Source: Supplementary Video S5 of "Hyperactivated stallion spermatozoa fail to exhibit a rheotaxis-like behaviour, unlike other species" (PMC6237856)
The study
The authors test how stallion sperm swim in still fluid and against flow in a microfluidic channel, varying flow velocity, medium viscosity and treatment with a hyperactivation agonist, and compare them with human and ram sperm.

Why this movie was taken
It is one of a set of static recordings (fresh or frozen-thawed sperm, with or without procaine) used to compare movement patterns without flow. Here fresh stallion sperm were incubated for 15 min with 5 mM procaine, a known hyperactivation agonist for stallion sperm, in TALP medium at pH 7.4. Semen had been diluted in INRA96 and stored at 4 °C. For motility analysis, sperm were placed in a 10 µm deep pre-warmed chamber and viewed by phase contrast at 37 °C; the movie itself is described only as a static droplet. Single panel, unstained, no fluorescent marker. Frame interval and scale are not given, and no clock or scale bar is visible in the frames supplied.

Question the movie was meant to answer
How do the sperm and their flagella move in still fluid after procaine treatment?

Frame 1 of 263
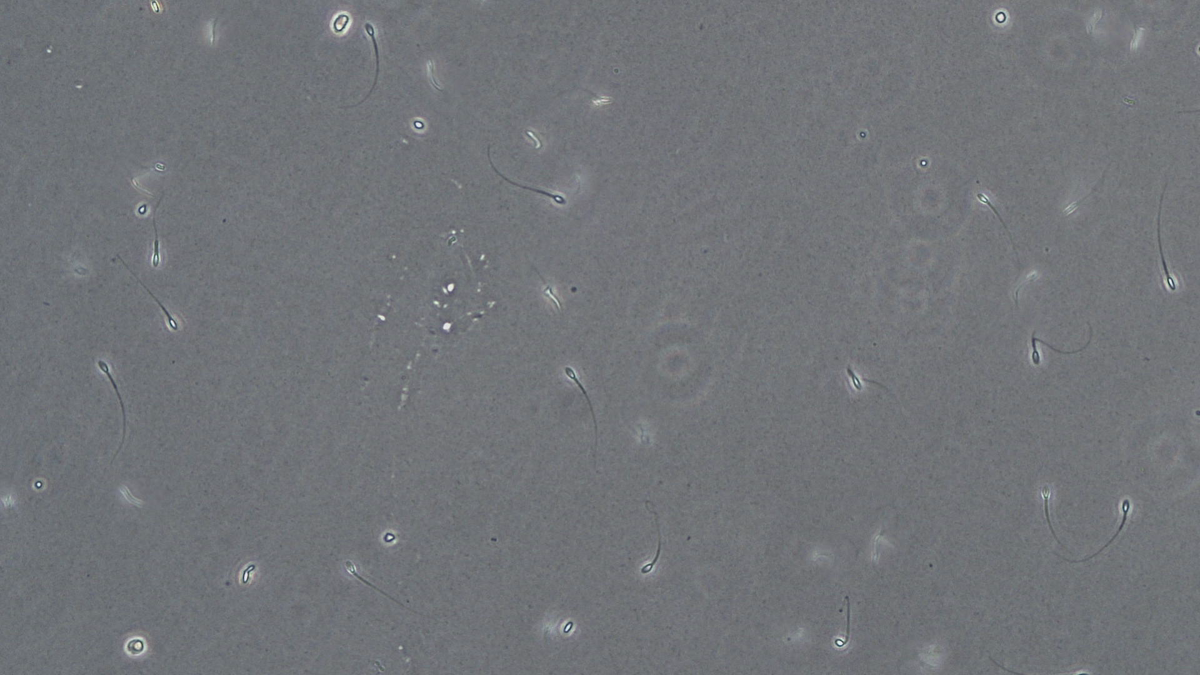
These stallion sperm are single-use swimmers: a flattened head carries the DNA, a mitochondria-packed midpiece lies behind it, and a long, tapering tail provides thrust. Inside the tail, dynein motors burn ATP to slide the axoneme's microtubule doublets, and because sliding is restrained and switches sides, bends travel toward the tip. In activated mammalian sperm the beat is fairly symmetrical and drives forward progress. In hyperactivation, bends become deep and one-sided, which in other work helps sperm detach from oviduct epithelium and penetrate the egg's coat. Calcium usually promotes this switch; how procaine triggers it in horse sperm is less settled. The experiment asks what that beat does to swimming without imposed flow.

After 15 minutes in procaine, the sperm are dispersed, point in many directions and show varied flagellar shapes. Several tails form shallow or broad, one-sided arcs, one curls at its tip, and another bends sharply close to its head. These bends are compatible with hyperactivation, but a single frame cannot separate an active beat from a fixed bend in an immotile cell. Some heads appear narrow and others broad, and several sperm are blurred, so cells probably differ in roll angle and depth. Swimming remains to be tested in later frames.

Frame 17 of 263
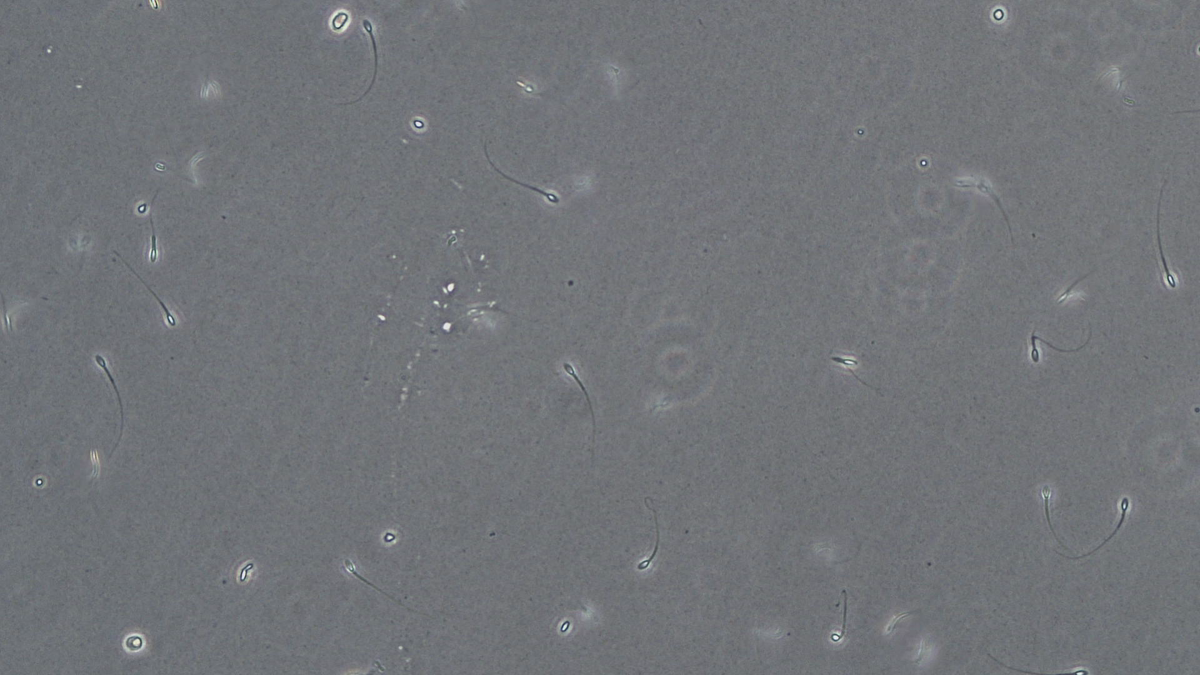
Two populations now separate: vigorous beaters, and sperm whose axonemes produce no visible bending. The sharply kinked, curl-tipped and most broadly arced tails keep their shapes, shifting only slightly together, so those bends are not evidence of hyperactivation as I had suggested; these cells are immotile or quiescent. Much of the blur I attributed to depth instead belongs to moving cells.

Several beaters circle almost in place. One beside the tail of the mid-field curved cell and one near the left edge each make more than one counterclockwise circuit, less than half a sperm length across, while one near the lower edge makes nearly two clockwise. A beat biased to one side gives a net torque and would drive such circling, as in hyperactivation; opposite directions rule out a shared current. Others zigzag and travel: one gains over half a sperm length before reaching the debris cluster, turning repeatedly. Smeared heads and mostly invisible tails hide the waveform, and without untreated sperm in this field procaine's contribution cannot be isolated.

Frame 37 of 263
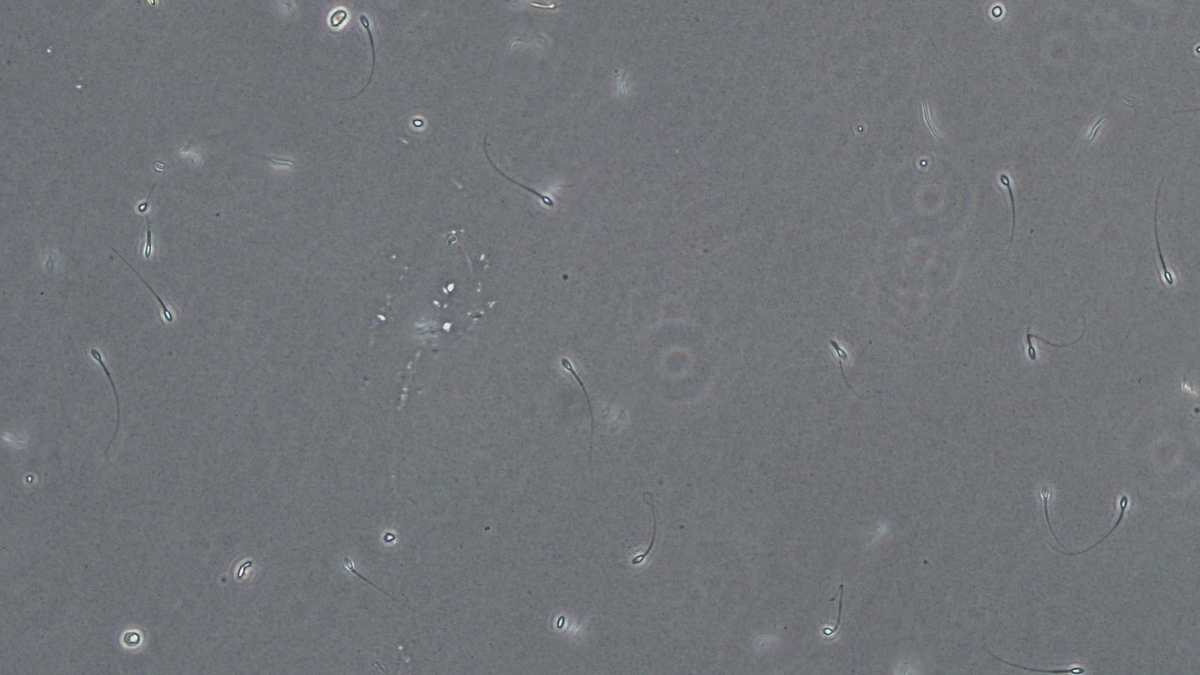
The motile sperm convert their beat into turning more than forward travel, in two ways. The circlers keep going round: those beside the mid-field curved cell and near the left edge each make about one and a half more counterclockwise circuits, while another above the hook-tailed cell near the lower edge makes more than two clockwise. Each keeps its direction, as a steady one-sided beat would produce.

The travellers zigzag instead. One that had been overlapping a quiescent cell swings clear, heads one way, then turns sharply back, ending nearly a sperm length from where it began. A neighbour swings its head from side to side and gains about half a length. A third passes the kinked-tail cell and covers more than a sperm length. Their turns alternate, so their net bias must be smaller or must change sign, though collisions or brief sticking could also deflect them. Their tails remain mostly unresolved.

The overlapped cell now shows a smoothly curved tail that holds its shape, as do most other quiescent sperm. One other sperm slowly pivots its head while its tail lags, suggesting weak residual activity.

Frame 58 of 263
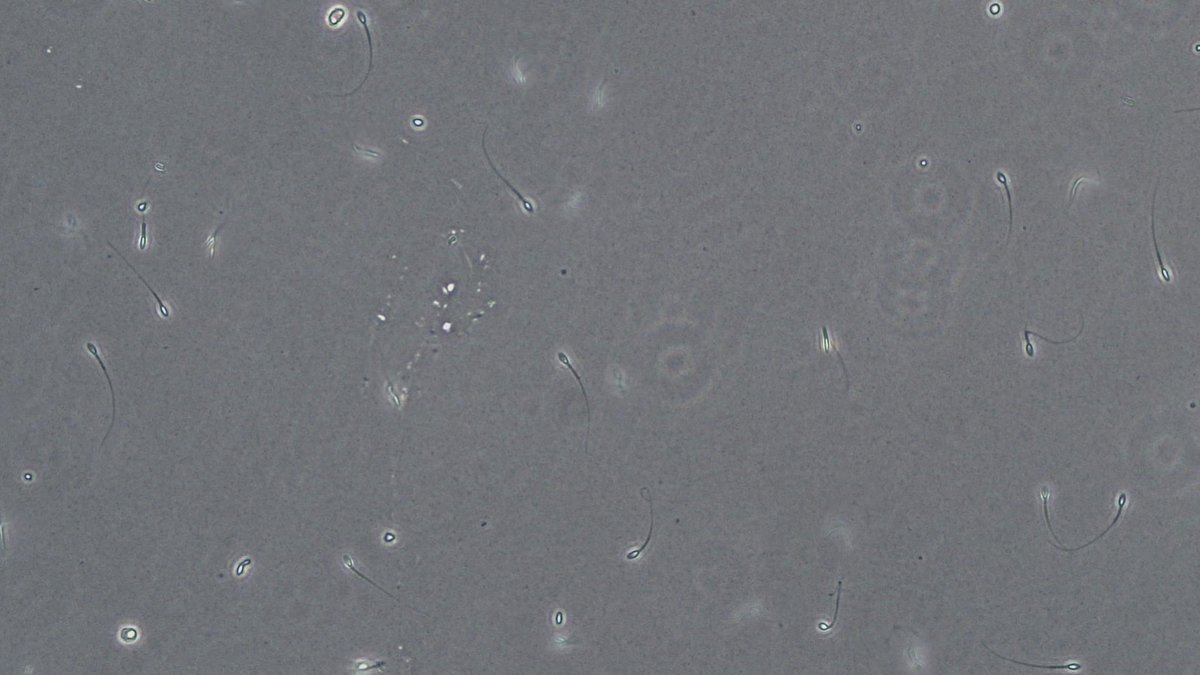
The travelling sperm follow zigzag paths: each head swings widely from side to side, but the axis of the zigzag advances. Two that started near each other show it well. One works steadily away from its neighbour and the other moves almost at right angles, each covering less than a sperm length. Each swing lasts several frames, and single frames can already hold more than one head outline, so a swing probably contains several beats. The turning bias then alternates between groups of beats, either because the bend asymmetry reverses or because the cell rolls; in mouse sperm, occasional rolling turns one circling direction into the other (PMC4354980).

The circlers show the other outcome: the mid-field one completes more than one and a half counterclockwise loops, the one above the hook-tailed cell more than two clockwise.

The sperm beside the debris leaves it, sweeping broadly as it goes, so its turning did not trap it there.

A smoothly curved quiescent cell shifts its head while its tail tip hardly moves. A circling neighbour passes over that head about every nine frames, so a push or local flow is likelier than its own axoneme restarting.

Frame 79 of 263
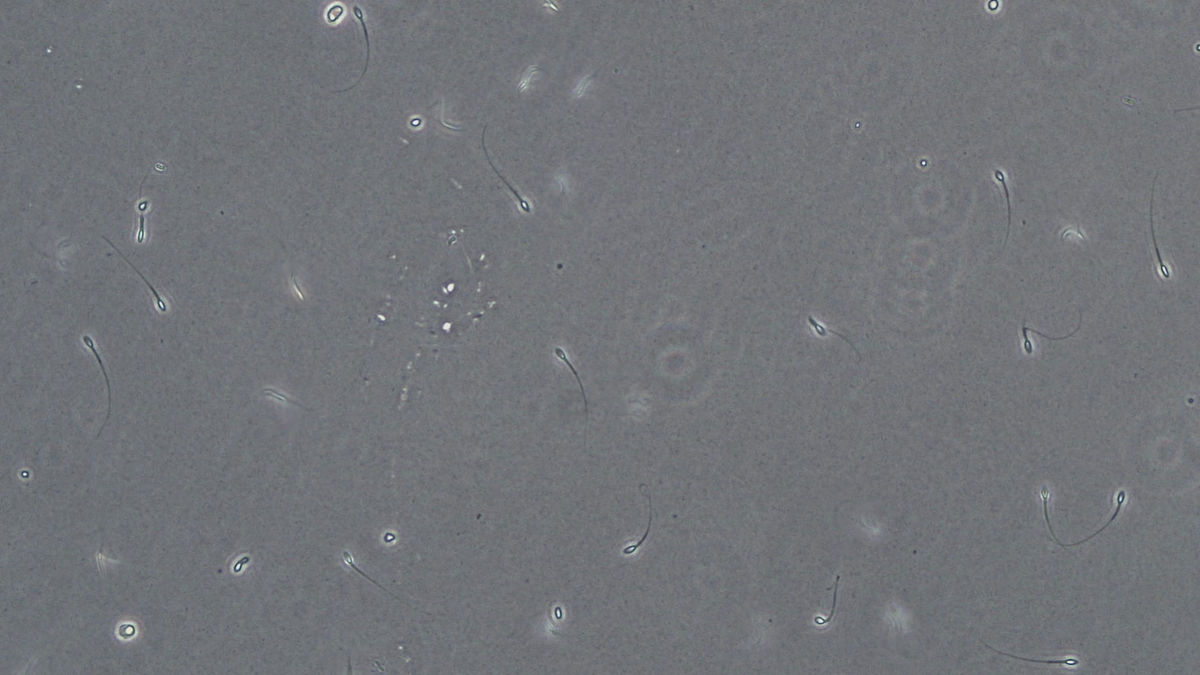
The motile sperm still divide into travellers and circlers, so the same vigorous beating yields very unequal displacement. One zigzags away from the lower edge of the debris and another enters from the side of the field; each gains roughly a sperm length. By contrast, the beater at the long curved cell's head loops more than two and a half times clockwise, another of that cell's neighbours also turns clockwise, and the mid-field circler makes about one and a half counterclockwise loops, all with little net progress. Sustained loops fit an axoneme strongly favouring one bend. Within a single frame, some heads smear into several outlines, so the beat probably outruns the sampling, and its frequency cannot be read from heading changes.

One traveller skirts a round body, turning sharply as it passes; contact may have added to that turn, but the body hardly moves. Another swimmer keeps circling a round body near the lower edge.

Near mid-field, a sperm swivels with its tail still resolved while edging headfirst, which suggests a slow, weak beat. The kinked and arced quiescent cells only drift slightly together, still without bending.

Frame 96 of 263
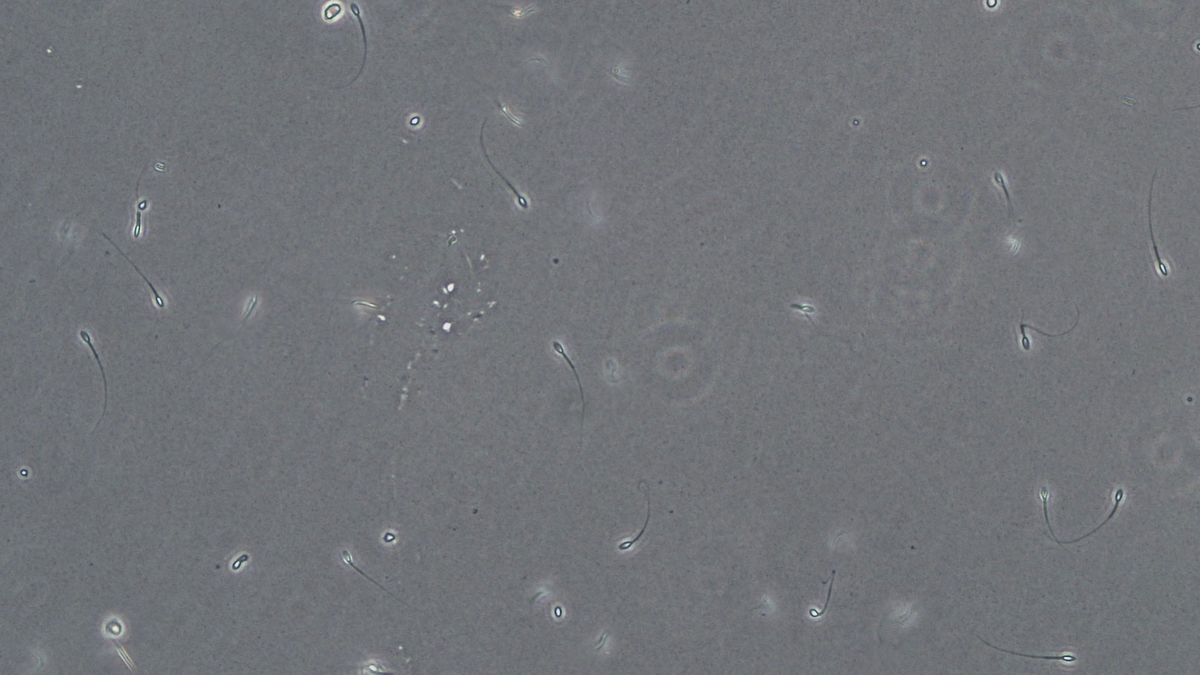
The motile sperm turn enough of their beat into thrust to cross obstacles and, in one case, to move one. Near the lower edge of the field, a sperm reaches a round body and appears to pass across it to the other side. The body shifts by about half its own width during the crossing, more than neighbouring quiescent cells drift in the whole interval. Contact or flow from the beating tail could have moved it.

Left of the debris, two sperm keep zigzagging. One reverses heading several times before reaching the debris edge; the other gains about a sperm length, a thin tail trailing behind its head. A third slips past the long curved cell's tail tip without rousing any bending. The circlers stay put: the mid-field one adds more than one counterclockwise loop and the one at the long curved cell's head more than two clockwise.

The mid-field swiveller pivots its head and bends its tail while moving headfirst by about a fifth of a sperm length, more than twice the drift of its quiescent neighbour. That supports a slow, weakly propulsive beat rather than a tether. A resting cell blurs as a swimmer reaches its tail, probably jostled passively.

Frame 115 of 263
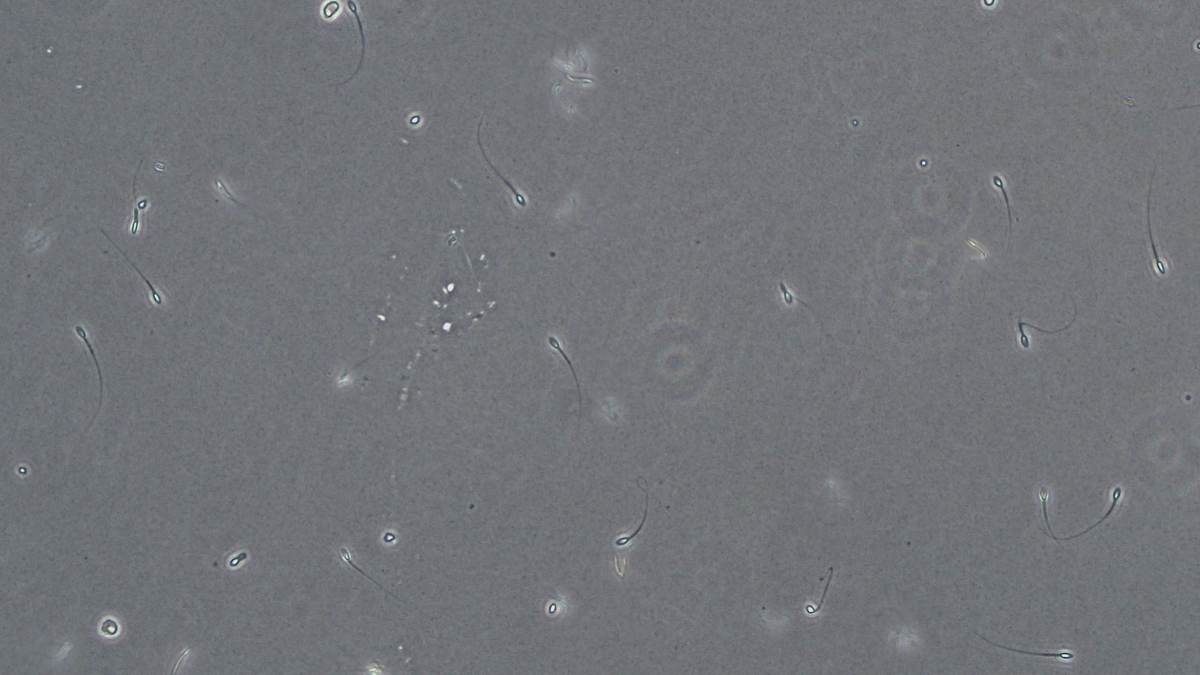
The motile sperm are still spending much of their beat on turning, and one beside the debris shows that the whole cell reorients. Working down the debris margin, its head swings from one side to nearly the opposite; its faint tail trails away from the debris at one moment and back across it later, while the cell gains less than a sperm length. At this scale viscous drag stops any coasting, so each turn must be driven continuously, probably by an axoneme favouring one bend, then the other as seen from above, although contact with debris could help.

The beat can still deliver thrust: another sperm left of the debris zigzags away and gains about a sperm length. Near the upper edge, three or more swimmers converge and their smears overlap; this may be a chance meeting, and the view cannot show whether they touch.

Another swimmer travels about three quarters of the way counterclockwise round a round body that barely shifts. The mid-field circler makes one and a half loops in the same sense. The swivelling mid-field cell advances another fifth of a sperm length, consistent with weak propulsion, and the curved quiescent cells keep their shapes.

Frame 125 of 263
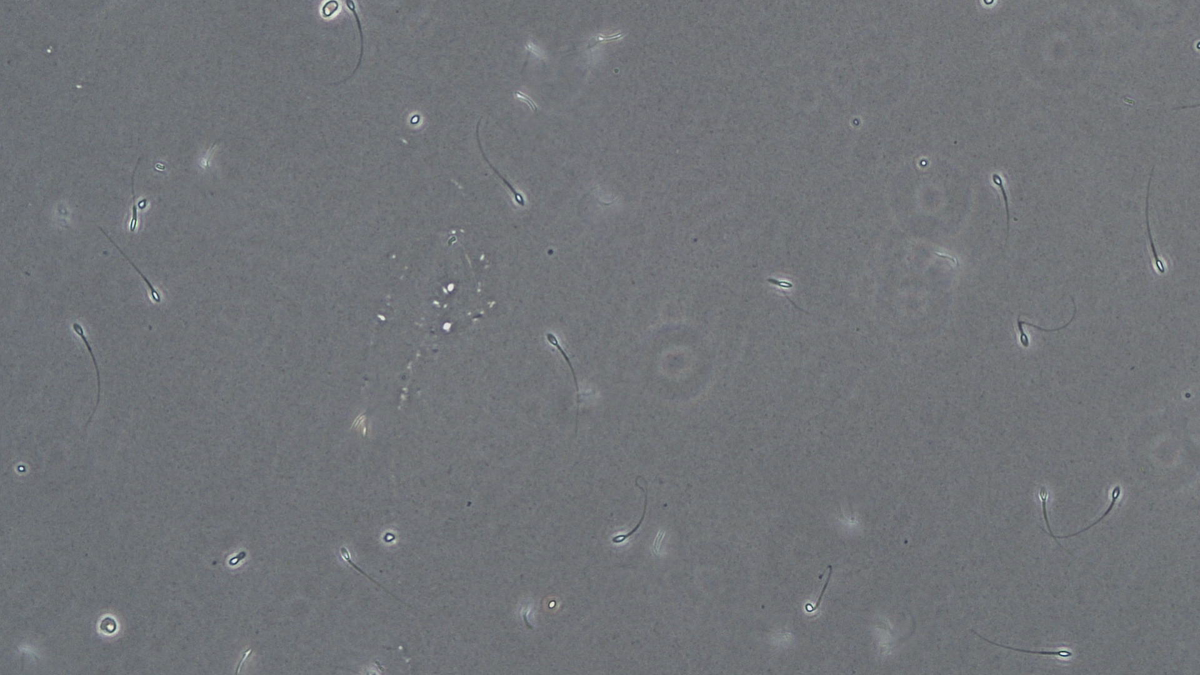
The motile sperm are meeting and parting independently, with no sign of lasting adhesion. The swimmers near the upper edge stay crowded for most of the interval and then separate into four distinct cells, which supports my chance-meeting reading.

The debris-side swimmer shows how turning uses up its beat: its head swings from nearly parallel to the strand to nearly across it as it reaches the margin, then swings back as the cell leaves below. Its net gain is under half a sperm length. Since most of this turning occurs in other swimmers away from debris too, a biased or large-amplitude beat probably drives it, with contact perhaps adding to it.

Near the curl-tipped cell, a swimmer moves past that cell's head, turning as it goes. The mid-field circler's counterclockwise loop carries it onto the curved cell's tail, which keeps its curve. The slow mid-field cell's head swings across while its tail, still clearly resolved, trails behind, and it advances about a tenth of a sperm length; so its beat is slow enough to follow, unlike those of the fast swimmers.

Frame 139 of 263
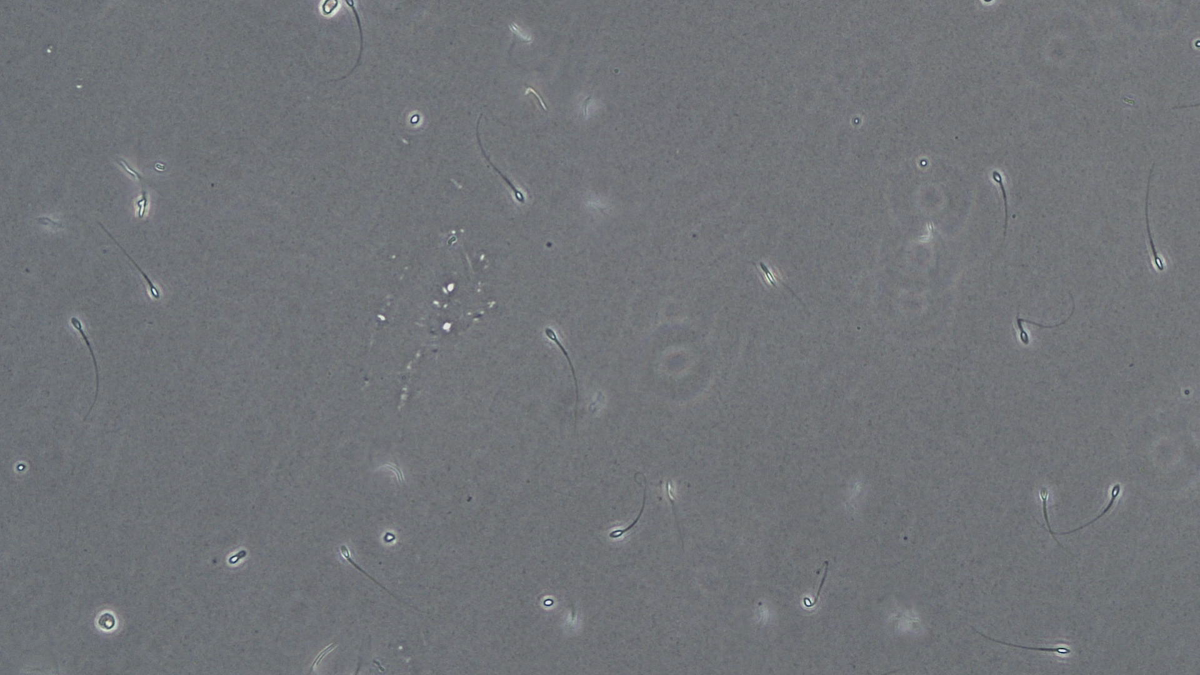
The beat can still leave the tail nearly straight behind the head, even in a sperm that then turns by about a quarter circle. The swimmer beside the curl-tipped cell first points along that cell's tail, then heads away with its own tail trailing toward the cell's head, then swings back to about its original heading. Despite this, it gains only about half a sperm length. The debris-side swimmer does the same: as it crosses below the strand it swings between two headings, its tail straight behind at the end of each swing, with a similar gain. Two separate cells alternating this way argue for a turning bias that reverses, or for rolling, more than for deflection by a neighbour. The mid-field circler instead completes a further counterclockwise loop, so its bias holds.

On the left, a swimmer overlaps the resting cell beside a round body; that cell's head blurs and its tail is lost from view, probably because it was jostled.

The slow mid-field cell swings its head into line with its tail and keeps advancing, so the angle near its midpiece was an active or flexible bend, unlike the quiescent cells' fixed shapes.

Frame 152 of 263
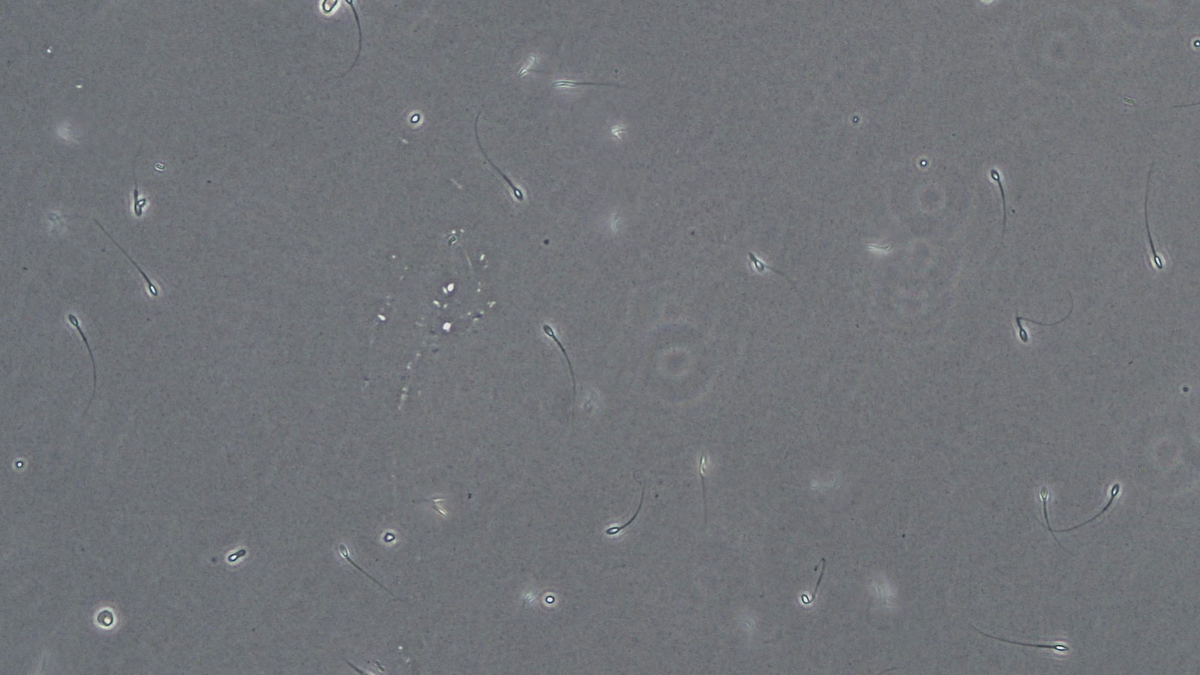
The circlers and the alternators now contrast clearly, as expected if bend bias is sustained in some axonemes and switches in others. The swimmer beside the tail of the mid-field curved cell completes a counterclockwise circuit a little under half a sperm length across and returns almost to its start, as it has done repeatedly. One to the right of the curl-tipped cell goes round nearly twice clockwise. Opposite directions argue against a shared current, and probably reflect which face of the cell is up: in mouse sperm that do not roll, that face sets the circling direction (PMC4354980). Tight looping fits hyperactivation, though the flagellar waves remain unresolved.

The swimmer leaving the curl-tipped cell does not complete a loop. It turns clockwise until it points down and to the right, tail straight behind, then counterclockwise to point upward again. The debris-side swimmer likewise turns one way, then back.

The slow mid-field cell's head angles away from its tail again as it creeps headfirst, supporting an active bend.

